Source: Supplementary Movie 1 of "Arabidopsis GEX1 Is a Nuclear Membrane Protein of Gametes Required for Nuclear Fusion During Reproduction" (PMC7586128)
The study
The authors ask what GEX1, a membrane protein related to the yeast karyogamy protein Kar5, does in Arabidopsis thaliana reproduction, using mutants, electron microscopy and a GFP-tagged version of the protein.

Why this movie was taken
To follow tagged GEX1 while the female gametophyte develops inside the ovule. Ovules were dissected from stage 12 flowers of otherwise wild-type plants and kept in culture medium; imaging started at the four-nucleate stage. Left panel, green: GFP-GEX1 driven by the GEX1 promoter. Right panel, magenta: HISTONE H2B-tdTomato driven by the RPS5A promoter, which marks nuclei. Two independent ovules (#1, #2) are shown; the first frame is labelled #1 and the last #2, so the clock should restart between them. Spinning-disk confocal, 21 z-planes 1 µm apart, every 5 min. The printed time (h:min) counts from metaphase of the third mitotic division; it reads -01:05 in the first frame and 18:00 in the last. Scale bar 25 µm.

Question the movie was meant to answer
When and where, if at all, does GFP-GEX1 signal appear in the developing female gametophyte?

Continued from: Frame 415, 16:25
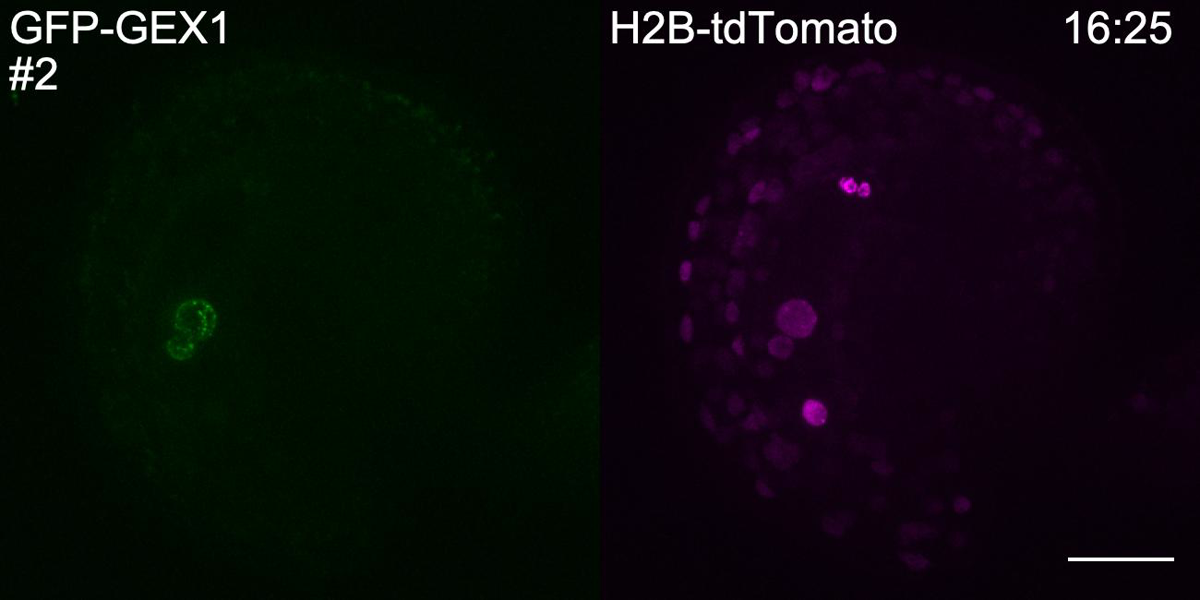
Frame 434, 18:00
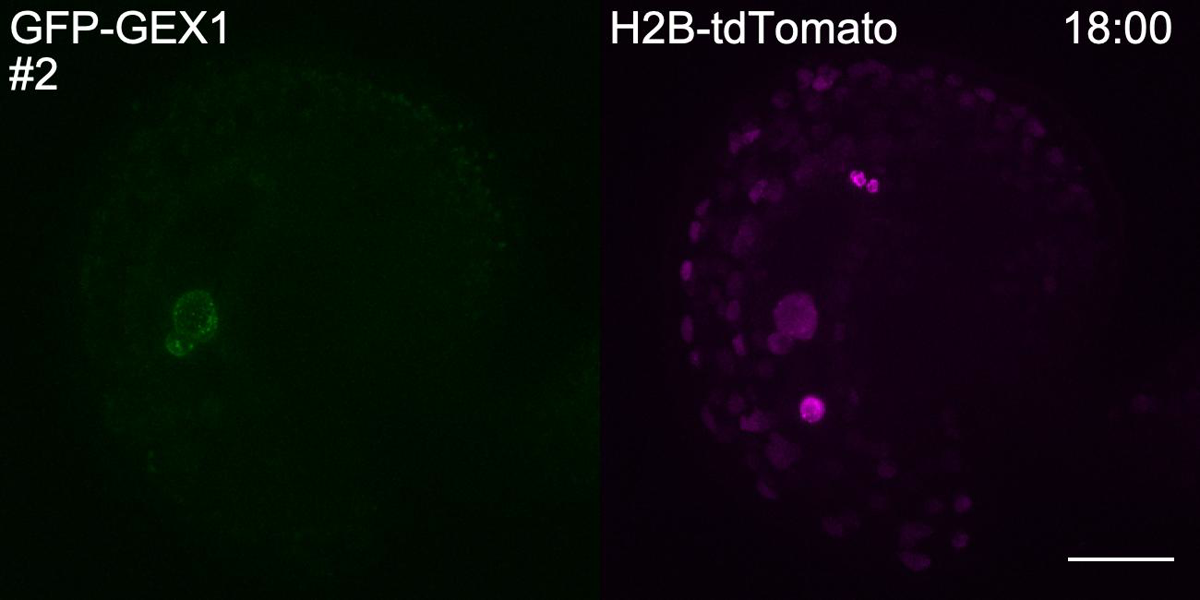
The unfertilised female gametophyte keeps GFP-GEX1 on its two gametic nuclei while the protein's pattern keeps changing. On the central cell nucleus, the curved row of puncta seen at 16:25 disperses into scattered speckles by 18:00. The egg nucleus regains bright spots by 16:40, and these change number and position until 17:45 before weakening. The evener signal I noted there was therefore temporary, which supports mobile, reversible patches, although nuclear rotation could contribute. The single central cell nucleus flexes and ends slightly broader, and it abuts the egg nucleus without merging, so GEX1 on neighbouring nuclei is not sufficient for fusion; they probably belong to separate cells.

The synergid nuclei show two lobes at 17:15 and overlap again by 17:45, confirming they remain separate. The compact antipodal nuclei move another 2-3 µm away. Neither type gains a GEX1 rim.

Both ovules thus give the same order: GEX1 appears around polar nuclear contact, precedes fusion, and later persists in central cell and egg.

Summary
The Arabidopsis female gametophyte develops as a syncytium that becomes a few specialised cells, and its central cell must bring together and fuse two polar nuclei. In both ovules, four nuclei condensed and divided almost synchronously at about 00:00, producing a micropylar and a chalazal group. The polar nuclei then left their groups, probably by cytoskeletal transport, and met at about 05:00 in ovule #1 and 04:05 in #2. GFP-GEX1 became detectable around then: a rim on one polar nucleus by 04:50 in #1, about ten minutes before contact, and an outline by 04:20 in #2, about fifteen minutes after it. The touching nuclei stayed distinct for hours, then became one rounded nucleus by about 09:00 in #1 and between 08:45 and 10:20 in #2, with one GFP-GEX1 ring replacing two outlines. The egg nucleus gained a haze during 05:45-07:15 and a clear outline by about 08:30 in both, and came to lie against the polar nuclei before they merged. Speckled GFP-GEX1 persisted on both until observation ended (14:55 and 18:00), and in #2 it kept rising until about 15:10. Antipodal nuclei never showed a rim.

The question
The movie answers clearly for detectable protein. GFP-GEX1 is absent around the gametophytic nuclei at the four-nucleate stage (from -01:05 in #1, -02:00 in #2), through mitosis, and until about 04:30 in #1 and 04:00 in #2. It first appears on the polar nuclei, well before they fuse, then on the egg nucleus, and remains on both at 18:00 in #2. In the study's companion movie, two more ovules show detectable signal only about 30-50 minutes after contact, so onset is near contact but not locked to it. The outlines fit the nuclear envelope or adjoining ER, but no membrane marker separates these. The answer is partial for a weak, rimless synergid haze in #1, which grew at steady H2B-tdTomato and so is not simply bleed-through, for onset of synthesis (GFP matures slowly) and for function.

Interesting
Polar nuclei touch for roughly four hours or more before becoming one rounded nucleus, so meeting is probably not the slow step; GEX1 accumulation might be. Other cultured ovules show an even longer gap, with attachment about 4 hours and fusion about 12 hours after the third mitosis (PMC7997040), and *gex1* mutant sacs keep unfused polar nuclei (PMC9324357). I am confident of the delay, unsure of the cause. Inducing GEX1 earlier, or imaging *gex1* mutants with envelope markers, would test this.

The egg nucleus abuts the polar nuclei in both ovules before they fuse (about 07:10 in #1, 06:00 in #2). Coordinated positioning might aid double fertilisation. The contact is fairly certain, though projection hides the intervening membranes; its purpose is a guess. Plasma-membrane markers and cell-specific actin disruption, followed by fertilisation assays, could test it.

GFP-GEX1 forms bright spots on both nuclei that change over tens of minutes, possibly mobile envelope or ER domains. I am moderately confident that the pattern changes, but nuclear rotation or tag-driven clustering could contribute. Faster imaging with ER and nuclear-pore markers, photobleaching, and a different tag would distinguish these.

